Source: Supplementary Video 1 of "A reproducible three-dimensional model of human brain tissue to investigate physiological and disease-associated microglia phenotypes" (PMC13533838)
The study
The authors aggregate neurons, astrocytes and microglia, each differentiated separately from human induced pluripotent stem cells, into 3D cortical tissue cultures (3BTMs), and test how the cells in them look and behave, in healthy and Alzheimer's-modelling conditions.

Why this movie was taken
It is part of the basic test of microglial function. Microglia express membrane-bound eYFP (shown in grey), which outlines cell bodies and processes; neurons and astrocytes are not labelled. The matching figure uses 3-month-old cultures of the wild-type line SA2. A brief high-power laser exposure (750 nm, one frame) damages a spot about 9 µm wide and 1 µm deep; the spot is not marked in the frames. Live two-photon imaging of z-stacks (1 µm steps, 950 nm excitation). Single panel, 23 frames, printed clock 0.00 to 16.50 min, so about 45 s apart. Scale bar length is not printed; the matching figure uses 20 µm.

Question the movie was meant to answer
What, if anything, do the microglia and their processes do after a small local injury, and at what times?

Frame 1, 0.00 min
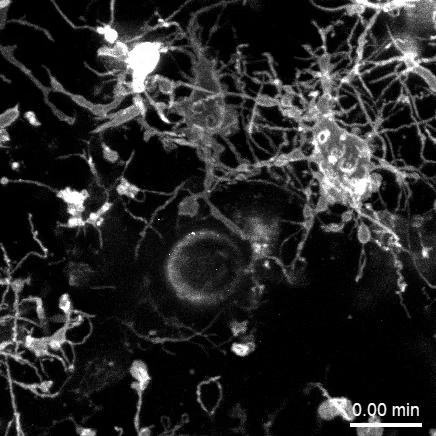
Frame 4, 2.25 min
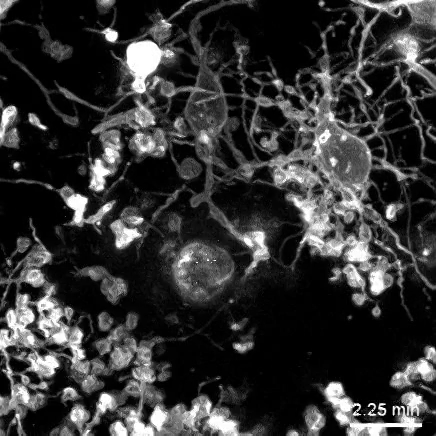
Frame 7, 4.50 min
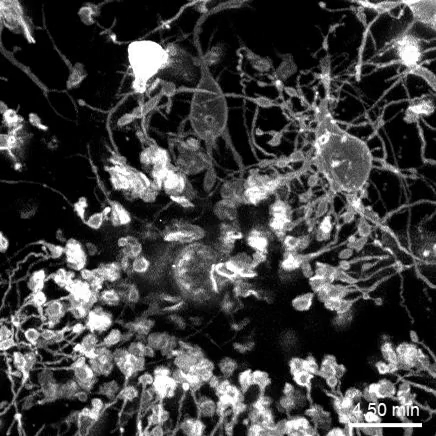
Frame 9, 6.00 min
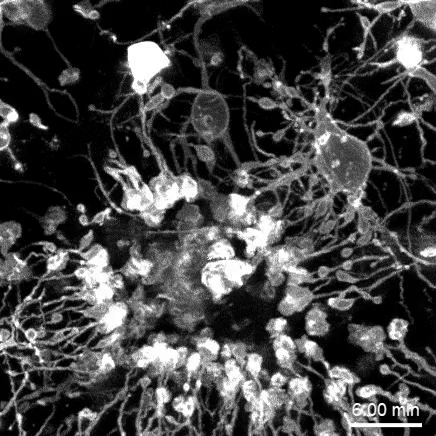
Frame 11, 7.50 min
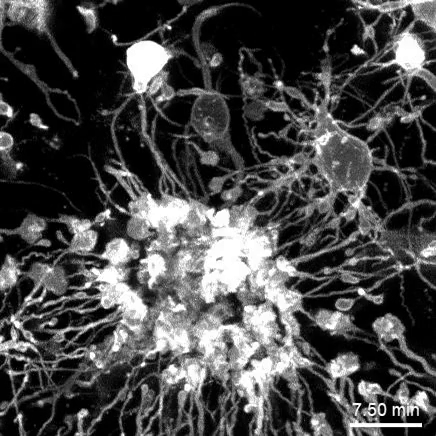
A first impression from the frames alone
One microglial cell stops ruffling on its far side while it feeds stalks to the wound, then resumes. Seen: far-side ruffles are lost by frame 4, the outline stays smooth through frame 11, and spikes return at frame 12 as the cover nears completion. The background notes report continuous ruffling of this cell without injury, so the pause is the unusual part. Inference: surveillance ruffling and directed outgrowth may compete for one membrane or actin pool, or the cell may polarise globally and release that polarity when its tips arrive. It is one cell, so the link to the wound is a correlation.

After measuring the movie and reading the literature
One microglial cell smooths during wound response
One human microglial cell that had ruffled its surface almost without pause before injury went smooth for about five minutes while processes in the field grew to a laser wound, then put out spikes again as the wound was being covered; a second bright cell did not show the same timing.

Limits first. This is one of two bright ruffling cells examined, in one injury event. The second follows another schedule: it was rounding before injury and ruffles at frames 19-23. No second injury movie, sham laser or receptor block is available, so cause and mechanism are untested.

Before the wound, the cell is restless. The baseline movie shows the same field and very probably the same cell throwing broad membrane fans for ten minutes. Over 13 frames its outline solidity is 0.62-0.90 and its far side changes by 31-111 grey levels per interval.

After the laser it still ruffles in frames 1-3. At frame 4 (2.25 min) the bright ruffles collapse, and in 8 of 8 frames to 7.50 min solidity is 0.944-0.972, a value reached in 0 of 13 baseline frames; the change falls to 6-9 by frames 9-11. The stop is graded: a flap and a dim sheet last to frame 8, and in a neighbour-free sector only frames 7-11 exceed baseline. That sector also has one equally quiet baseline interval. Control sharpness dips during the pause, but stays in the baseline range, and thin filaments beside the cell remain visible.

At frame 12 (8.25 min) spikes appear while the wound disc is filling: 0.41 covered at frame 11, 0.66 at 12, 0.80 at 13. The return is partial. Spikes give way to thin processes, the bright body shrinks, and change is low again at frames 19-23. 'Resumes' is too strong.

Bright material below the cell moves toward the wound during the pause, but a projection cannot prove that it belongs to this cell, and stalk width gave no usable relation to ruffling. Nor was the far pole compared with the wound-facing pole, so 'far side' describes where ruffles could be seen, not a proven asymmetry. Polarisation toward the wound is the likeliest account (inference, about 50%); a uniform purine effect or a chance quiet spell would fit much of the data.

The source text reports extension, ensheathment at 10-12 min and speeds; the passages read are silent on this, and its figures could not be opened. The nearest paper, PMC13296839, already reports distal retraction during proximal extension in mouse slices. What is left is a reversible smoothing of somatic ruffles in one human cell: a new case of a known kind. Many cells, before and after injury, with closure delayed, would decide it.

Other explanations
1. Uniform effect of ATP/ADP on the whole cortex (rounding), ending as the purine clears: about 25%. For: fast onset; the smooth outline covers all of the soma that can be scored, not only its far pole. Against: thick stalks stand below the cell during the pause, though ownership is not proved. No purine measurement.
2. Spontaneous quiet spell of an irregular ruffler: about 18%. For: one cell; one quiet baseline sector interval; quiet recurs at f19-23. Against: 0 of 13 baseline frames as smooth as the 8 pause frames.
3. Focus, saturation or projection artefact: about 5%. For: control sharpness dips in the pause. Against: nearby filaments stay visible, values stay in the baseline range, and a high-gain view shows no hidden fans apart from the flap and dim sheet.
4. Imaging light damage: about 2%. Ten minutes of imaging without injury did not stop the ruffling.
5. Loss of a contact partner (a contributor, not exclusive): the ruffling neighbour at upper left in baseline is gone or a bead by f1. It may explain lower activity at f1-3, not the f3-f4 stop or f12 spikes.

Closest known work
Nearest: PMC13296839 (opened). Mouse-slice microglia extend proximal processes toward ATP or amyloid-beta while distal processes retract into the soma on a similar time scale, read as membrane redistribution. Same: suppression away from the stimulus, coupled to directed extension. Different: ATP pipette or amyloid, mouse slice, 20-45 min, processes rather than somatic ruffles; no release described in the passages read. Left as new: a reversible smoothing of somatic ruffles in one human iPSC-derived microglial cell after a laser wound.
PMC4900667 (opened): neutrophil membrane tension inhibits other protrusions; no microglia.
PMC5783715 (opened): surveillance and directed outgrowth differ in mechanism (THIK-1, P2Y12); no pause in passages read.
PMC4424843 (opened): processes redirect from random scouting to laser injury.
PMC6513965 (opened): repulsion then attraction at some photodamage sites; different.
PMC7798195, PMC13193015, PMC10929239, PMC8906810, PMC2857828: opened by keyword; no reversible far-side arrest in passages read.

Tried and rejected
Imaging photodamage: rejected by the baseline movie. Focus and saturation: judged unlikely, not fully excluded. Repeat in the top-right cell: failed, timing differs. Field-wide far-side retraction as injury-specific: rejected, baseline also declines. Stalk width as a measure of feeding: unusable, the window mixes in passing bulbs (20 px at f3-4, 6 px at f13). The wide annulus and solidity measures can include a bright baseline neighbour; the smaller sector narrows the strict pause to f7-11.

